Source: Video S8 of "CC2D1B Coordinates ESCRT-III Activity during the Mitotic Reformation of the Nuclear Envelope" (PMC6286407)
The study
The authors use live imaging, protein depletion and biochemistry in human cell lines to ask what the protein CC2D1B does when the nuclear envelope is rebuilt after mitosis. They focus on its relation to the ESCRT machinery, which remodels membranes and is known to take part in sealing the nuclear envelope.

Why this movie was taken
It is one of a set following different ESCRT proteins through cell division with and without CC2D1B. HCT116 cells (a human cell line) stably express GFP-CHMP7 (green); CHMP7 is an ESCRT-associated protein that can bind endoplasmic reticulum membranes. No separate DNA marker is listed for these cells. Two sequences play one after the other, labelled in the frame: siCtrl (control siRNA) first, then siCC2D1B (siRNA against CC2D1B), which starts at 10 s of playback. Spinning disk confocal, 100x objective, about 48 h after transfection, one image every 15 s. No clock or scale bar is visible in the two frames checked.

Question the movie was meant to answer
Does depleting CC2D1B change where and when GFP-CHMP7 is found during cell division, and if so how?

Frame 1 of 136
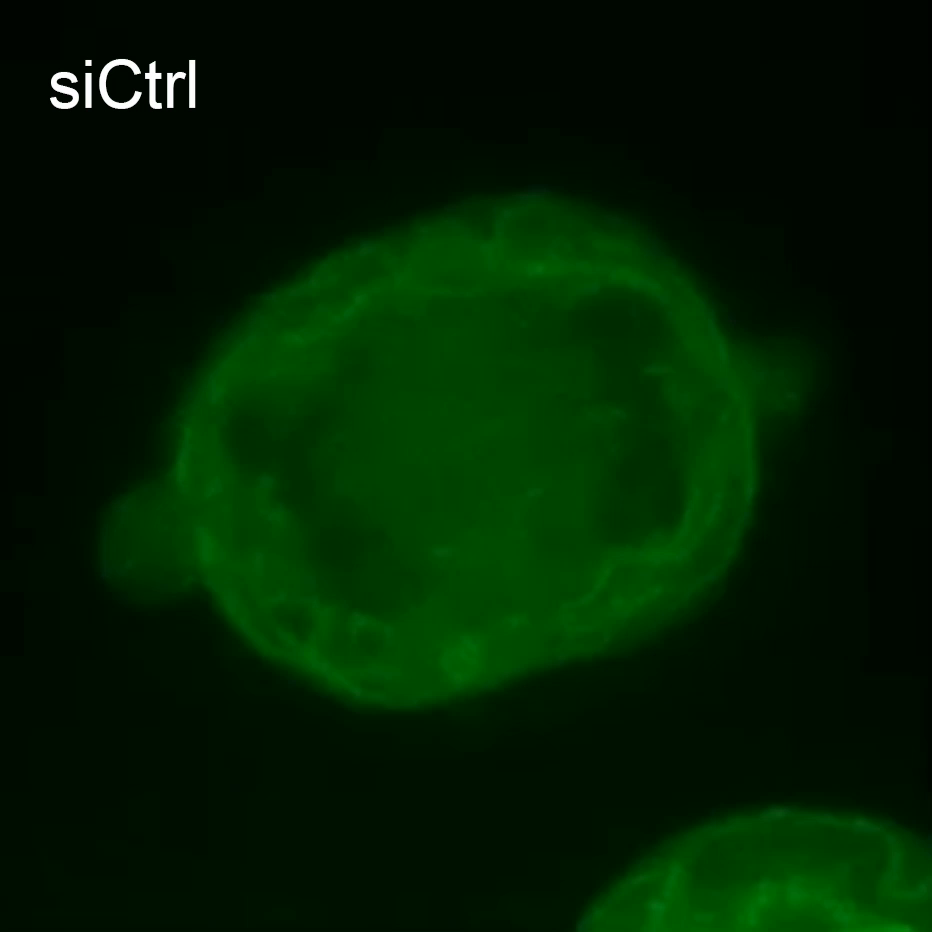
A human HCT116 cell is in mid-division, probably anaphase, with its nuclear envelope not yet rebuilt. No DNA marker is present, so I infer the chromosomes from two dark patches that exclude GFP-CHMP7, facing each other across a cell elongated along the same axis. Blebs at both ends fit the polar cortex relaxing as the cell prepares to cleave, and no deep furrow has formed.

GFP-CHMP7 marks curved membrane sheets packed beneath the cell surface, most likely mitotic endoplasmic reticulum, over a diffuse, presumably cytosolic pool. It does not outline the chromatin or form bright foci there. The few faint short streaks inside could be ER strands among the spindle fibres.

From other work, ER membranes wrap the chromatin in late anaphase, leaving holes where spindle microtubules pass through. CHMP7 meets the inner nuclear membrane protein LEM2 there and nucleates ESCRT-III polymers, which, with the ATPase VPS4 and the microtubule-severing enzyme spastin, help clear microtubules and seal the holes. CC2D1B belongs to a family that binds CHMP4 proteins, so it could control when or where these polymers assemble.

This control will show when CHMP7 reaches the re-forming envelope and how long it stays, the baseline for judging CC2D1B depletion.

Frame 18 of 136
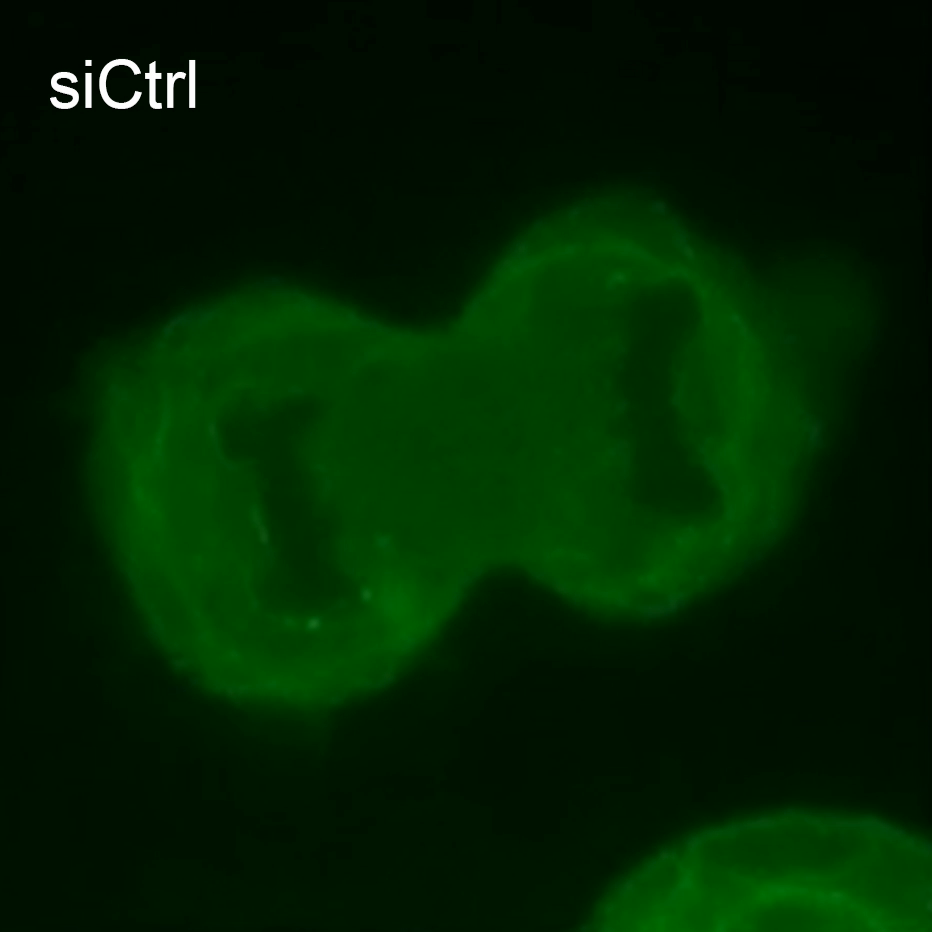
The cell has gone from anaphase into cleavage, and CHMP7 is beginning to collect at the chromatin. If each movie frame is one acquisition, this took about four minutes. The equatorial cortex starts to draw in within the first minute or two, on one side before the other, while the cell lengthens only slightly. By now the equator has narrowed by about 40%, as expected of an actomyosin ring, and the chromatin masses have moved further apart, which confirms the anaphase reading. Both masses condense into narrower, sharply bounded plates.

ER membranes carrying GFP-CHMP7 come to lie along the edge of one plate early in the interval. Only later, with the furrow well formed, do small bright foci stand out at that plate's rim, plus a short line on its pole-facing side. The sister plate shows little more than a faint spot near one end. Most GFP-CHMP7 remains diffuse or on peripheral ER.

Membrane contact thus seems to precede CHMP7 concentration. The foci are probably early assemblies on the re-forming envelope, perhaps at remaining holes, but without LEM2, ESCRT-III or microtubule markers I cannot confirm that.

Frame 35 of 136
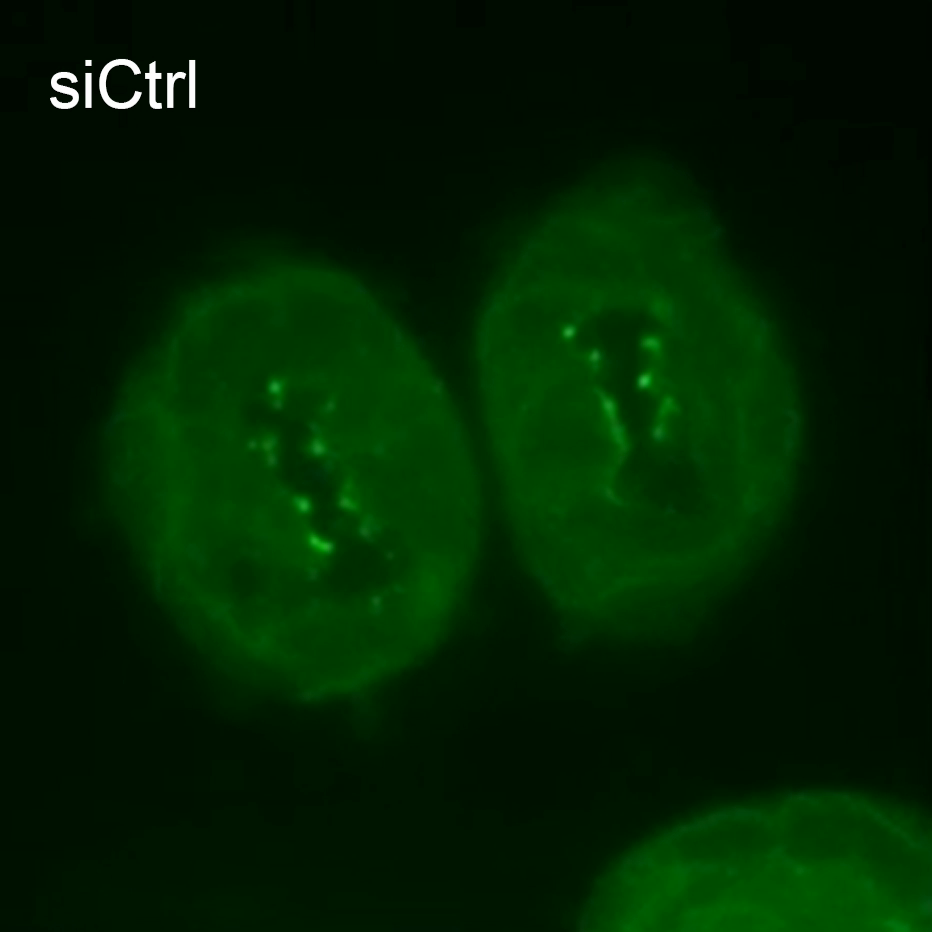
Both daughters now concentrate CHMP7 at their chromatin as the furrow closes, so nuclear envelope assembly and cleavage overlap. The sister plate gains foci within about a minute (assuming one acquisition per frame), so its lag was brief. The daughters look separate in this plane about two minutes into the interval, though a thin bridge could lie outside it. CHMP7 reaches half its peak at about that moment and peaks a minute or more later.

In both daughters, foci build up first at the plate's ends and along its pole-facing side, and become prominent on the midzone-facing side later, so by now they flank both faces. In other work on cells with one-poled spindles, CHMP7 also spreads as a wave, from the face away from the spindle to the face engaging it, yet it assembles with normal kinetics without microtubules (PMC8324300). The order here may therefore follow membrane arrival as much as microtubule-filled holes, and focus drift could shift which face is visible.

The chromatin narrows and, in the left-hand daughter, bends between foci. A few dots in that daughter lie off the chromatin, some on ER near the pole, so CHMP7 can cluster elsewhere in a control cell. Recruitment has just passed its peak. Much GFP-CHMP7 stays diffuse, so only part of the pool is recruited.

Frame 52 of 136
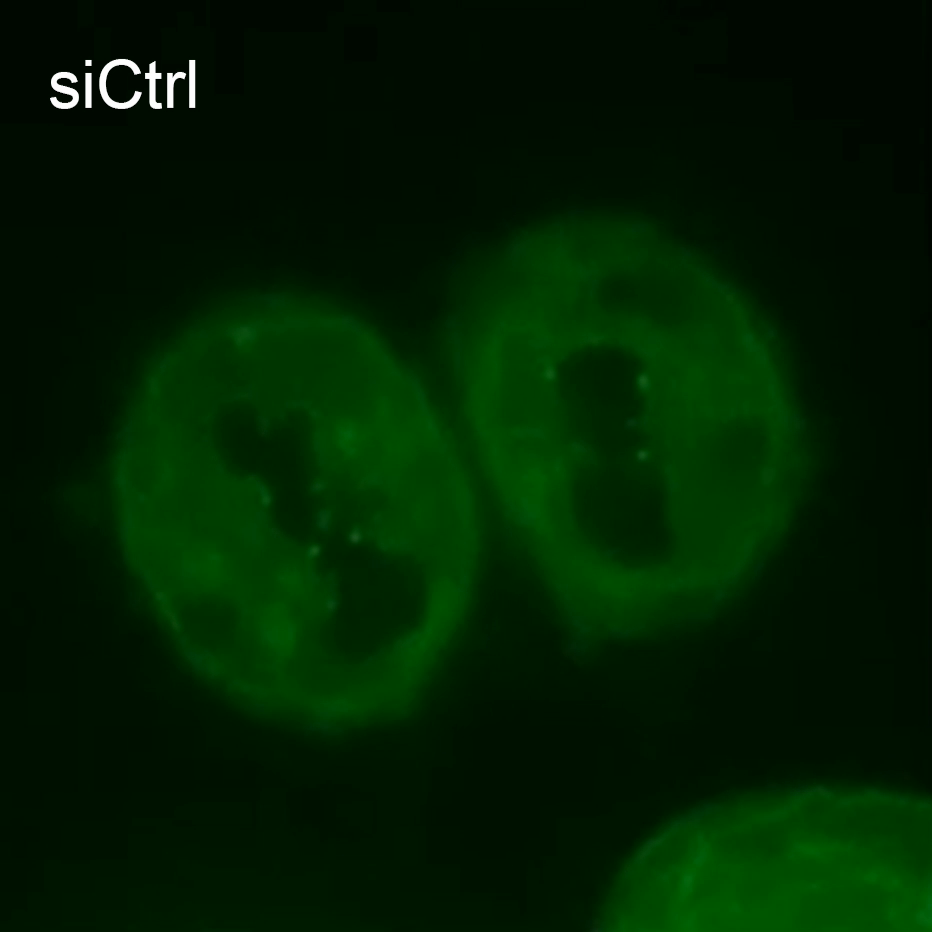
Both daughters now release CHMP7 from the chromatin surface as their nuclei expand, losing nearly nine-tenths of the signal in foci over about four minutes (one acquisition per frame). In the left-hand daughter foci thin out from the start. In the right-hand one, the midzone-side line shortens into a few bright foci, which hold for about two minutes and then fade quickly. Bleaching alone is unlikely, because the diffuse GFP-CHMP7 dims by less than a tenth. Recruitment above half its peak thus lasts about four minutes in each daughter, with a tail of weaker foci still present now. It probably ends as VPS4 disassembles the polymers and holes close.

The GFP-free chromatin regions swell first at their ends, leaving a narrower waist where most of the last foci sit. In other cells this central region, crossed by dense spindle microtubules, seals late, which may explain the pattern. Swelling fits chromatin decondensing and nuclear import resuming. CHMP7 exclusion does not prove sealing, since dense chromatin excluded it before the envelope formed.

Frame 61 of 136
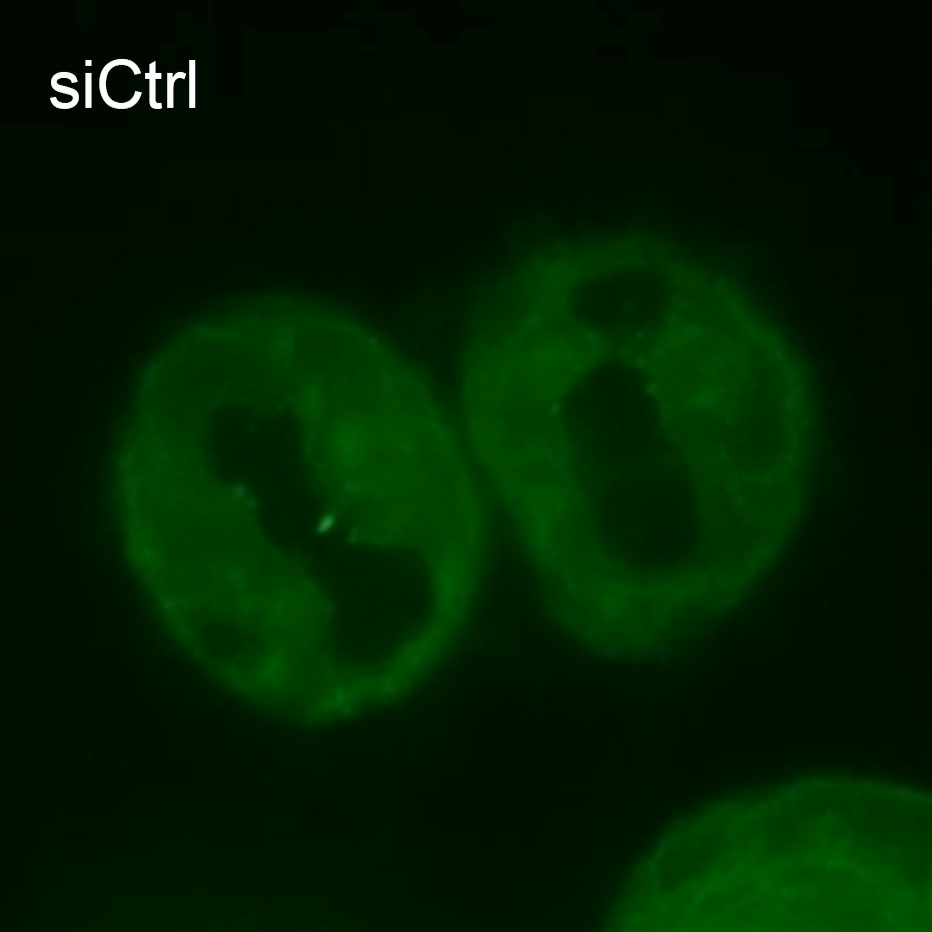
The two daughters now differ in how they finish nuclear assembly: the right-hand one has almost stopped concentrating CHMP7, while the left-hand one still does so at its nuclear waist. In the right-hand daughter the waist fills out into a smooth oval and its foci fade first. A pair flanking one end of the nucleus lasts longer but is faint by now, so the waist is not always the last part to clear.

The left-hand nucleus stays constricted. Most of its foci dim, yet one at the waist roughly doubles in brightness, becomes a short rod, and is still bright when the sequence ends more than a minute later (one acquisition per frame). CHMP7 may be collecting at a late-closing hole, perhaps around remaining microtubules, though merging foci or a focus shift could also explain the brightening. Clearance in this daughter is therefore unfinished when recording stops, and how long its last assembly lasts is unknown. This variability within one control pair will matter when judging CC2D1B depletion.

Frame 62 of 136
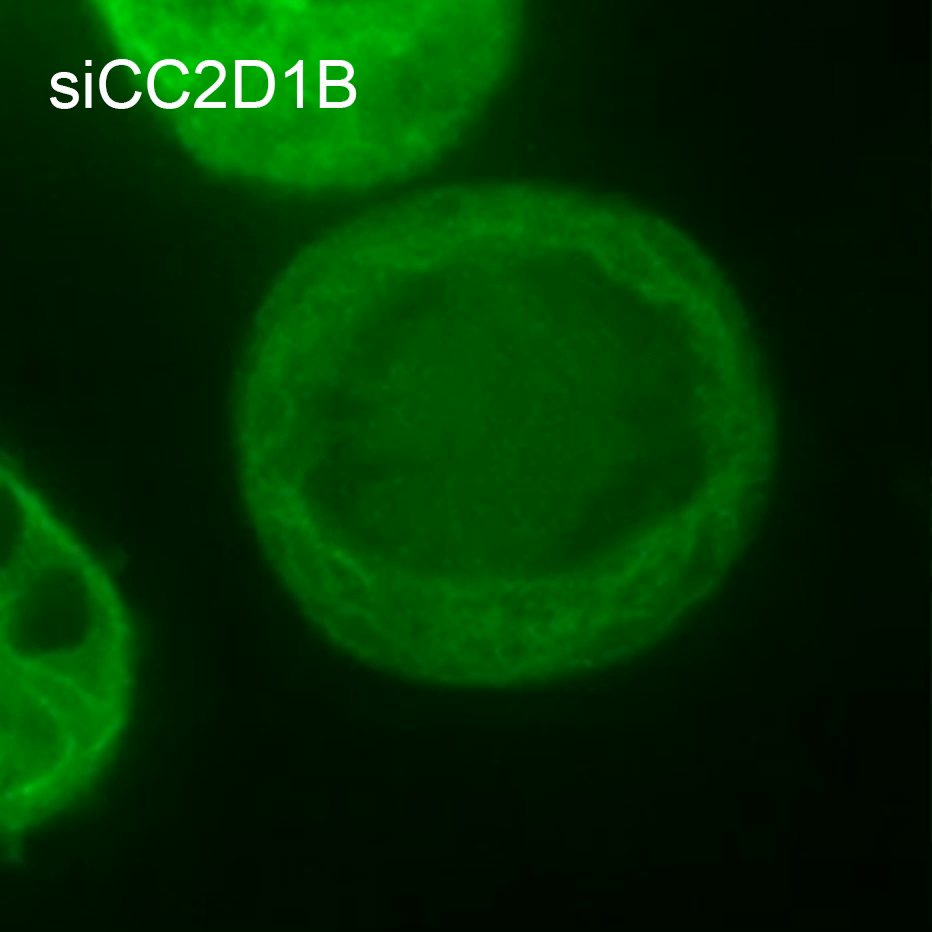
The movie now switches to a different cell, treated with siRNA against CC2D1B, so the difference from the last control frame is not a response over time. This cell is still dividing, before envelope rebuilding: it is round, without a furrow, and GFP-CHMP7 lines layered membranes beneath the cortex, probably mitotic ER, as in the control's opening.

Inside this layer, a diffuse CHMP7 pool fills the presumed spindle region. Darker, poorly bounded patches toward opposite sides probably mark two separating chromosome masses. They lie roughly nine-tenths as far apart as the control's did at its start, so anaphase is likely, although without a DNA label I cannot exclude a prometaphase ring seen at an angle. CHMP7 forms no bright foci at them, so there is no sign here of premature recruitment.

If this is anaphase, the two sequences start at similar stages of chromosome separation, with this cell rounder and perhaps slightly earlier. Its recruitment should be timed against both separation and furrowing. Neighbouring cells differ in brightness, so focus persistence and placement are safer comparisons than raw intensity.

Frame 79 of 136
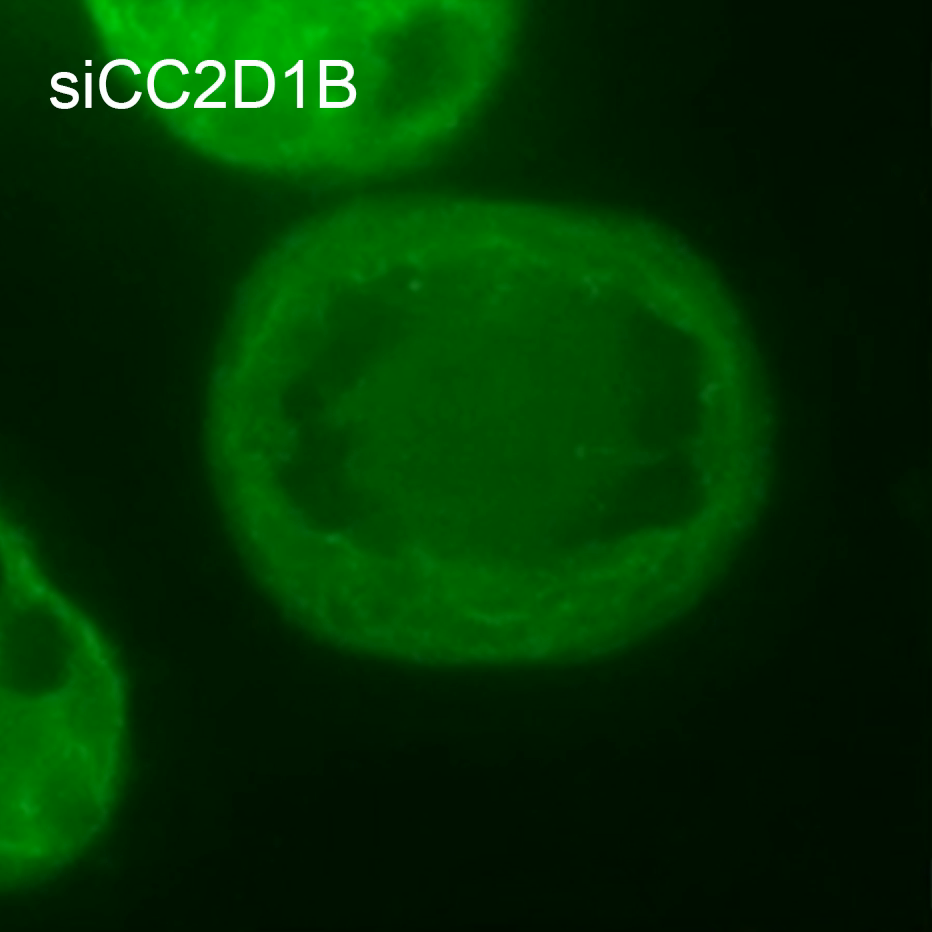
The CC2D1B-depleted cell is in anaphase, and CHMP7 begins to gather as small foci at the inner edge of the ER layer before any furrow has formed. Over about four minutes (one acquisition per frame), the cell lengthens by only about 5% along the axis joining its two GFP-excluding regions, and its equatorial sides flatten. Those regions grow sharper and move slightly apart on opposite sides of a broad, diffuse midzone, as separated chromosome masses would.

CHMP7 stays mostly diffuse or on ER for most of the interval. Only near the end do faint dots stand out, some on the pole-facing side of one mass and near the ends of both, others on ER between them. A short streak within one mass could be membrane along spindle fibres.

The control's distinct foci came only with a well-formed furrow and with its chromosome masses further apart. Here the masses are only now as far apart as the control's were at its start, when it had no foci. This may be early recruitment relative to both cleavage and spindle elongation. Alternatively, elongation and furrowing may be slow, since the time from the sequence's start is about the same in both, or the dots may be ordinary ER junctions; whether they grow and persist on chromatin will help decide.

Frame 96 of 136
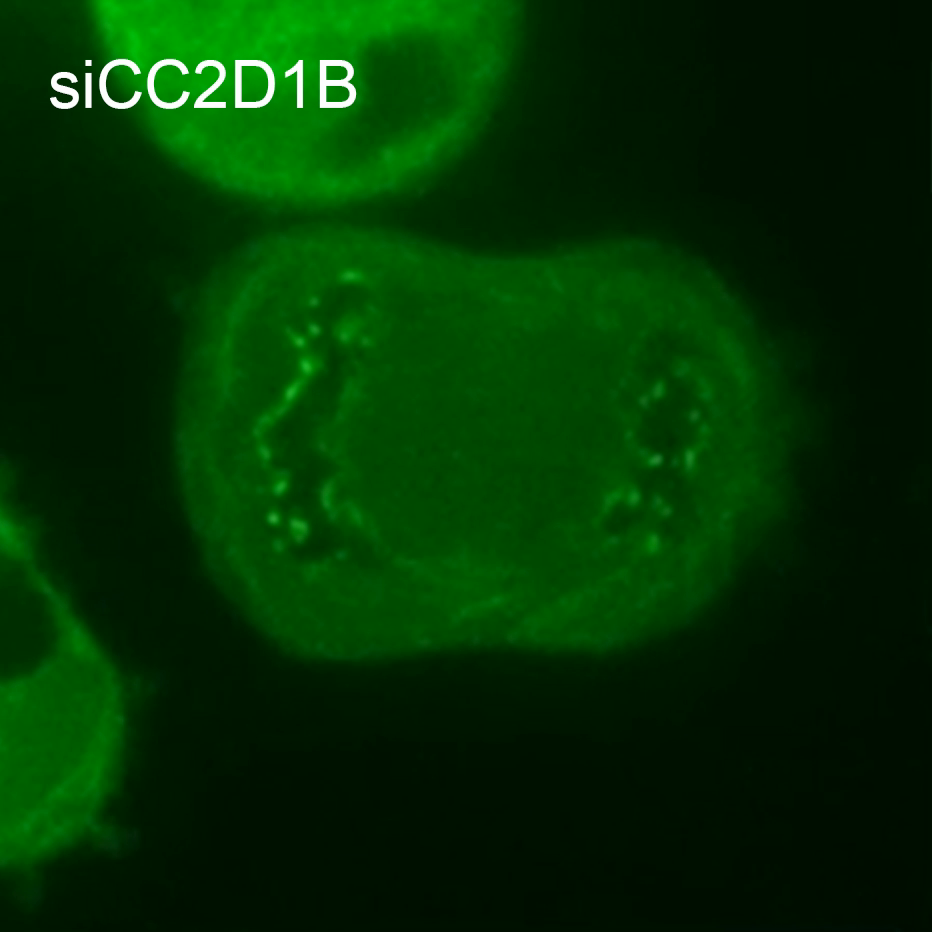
CHMP7 now assembles strongly on both chromatin masses while cleavage has barely begun, so the faint dots of the last note were real early recruitment, not ordinary ER junctions. Within about a minute (one acquisition per frame), foci brighten at the ends and pole-facing sides of both masses, and by two minutes they form beaded lines there. Only afterwards does the equatorial cortex draw in, and the furrow is still shallow. The control had few foci even with a well-formed furrow, so the order relative to cleavage differs, although a slow furrow in this cell could also produce that.

The pole-side-first sequence is retained, with a fainter midzone-facing line following on the left-hand mass. Depletion therefore seems to shift timing more than placement. CC2D1B may normally restrain CHMP4, so that without it CHMP7–ESCRT-III assemblies nucleate too early, but this is a guess.

In the right-hand mass, foci come to ring separate GFP-excluding lobes. Membrane may be enclosing chromosomes before they compact together, or the plane may cut a folded plate.

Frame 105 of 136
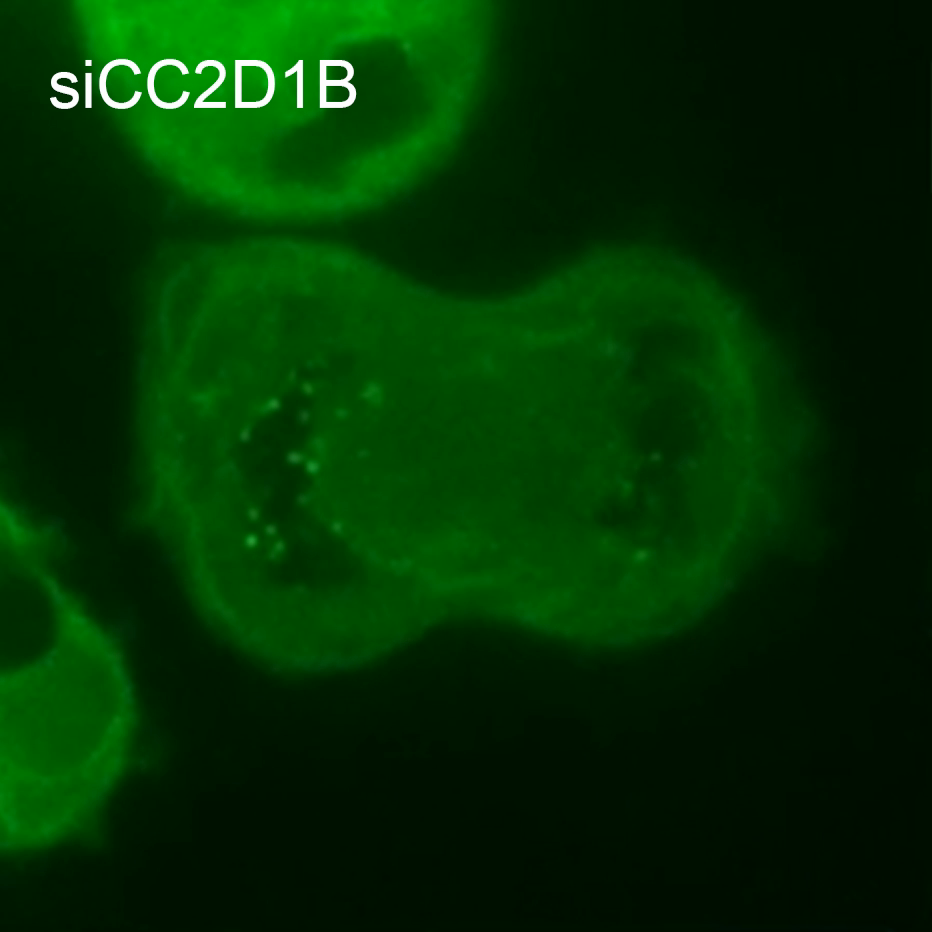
CHMP7 now begins to leave the chromatin while cleavage is still under way, so in this CC2D1B-depleted cell both its arrival and its decline come early relative to the furrow. In the left-hand mass, the pole-facing beaded line holds for about a minute (one acquisition per frame), then shortens and breaks into a few dots. The midzone-facing membrane meanwhile goes from a faint line to discrete foci, some still bright, which again fits the pole-side-first order. The right-hand mass loses most of its foci and the rings around its lobes. The furrow deepens steadily but remains wide open; control foci were still prominent once the daughters looked separate.

VPS4 may already be disassembling the earliest polymers. Whether their holes are sealed is unknown. Focus shift could explain part of the loss, since the right-hand mass also blurs and a neighbour's nucleus changes outline.

A few dots lie off the left-hand chromatin, toward the midzone, perhaps on ER or on a chromatin lobe outside this plane.

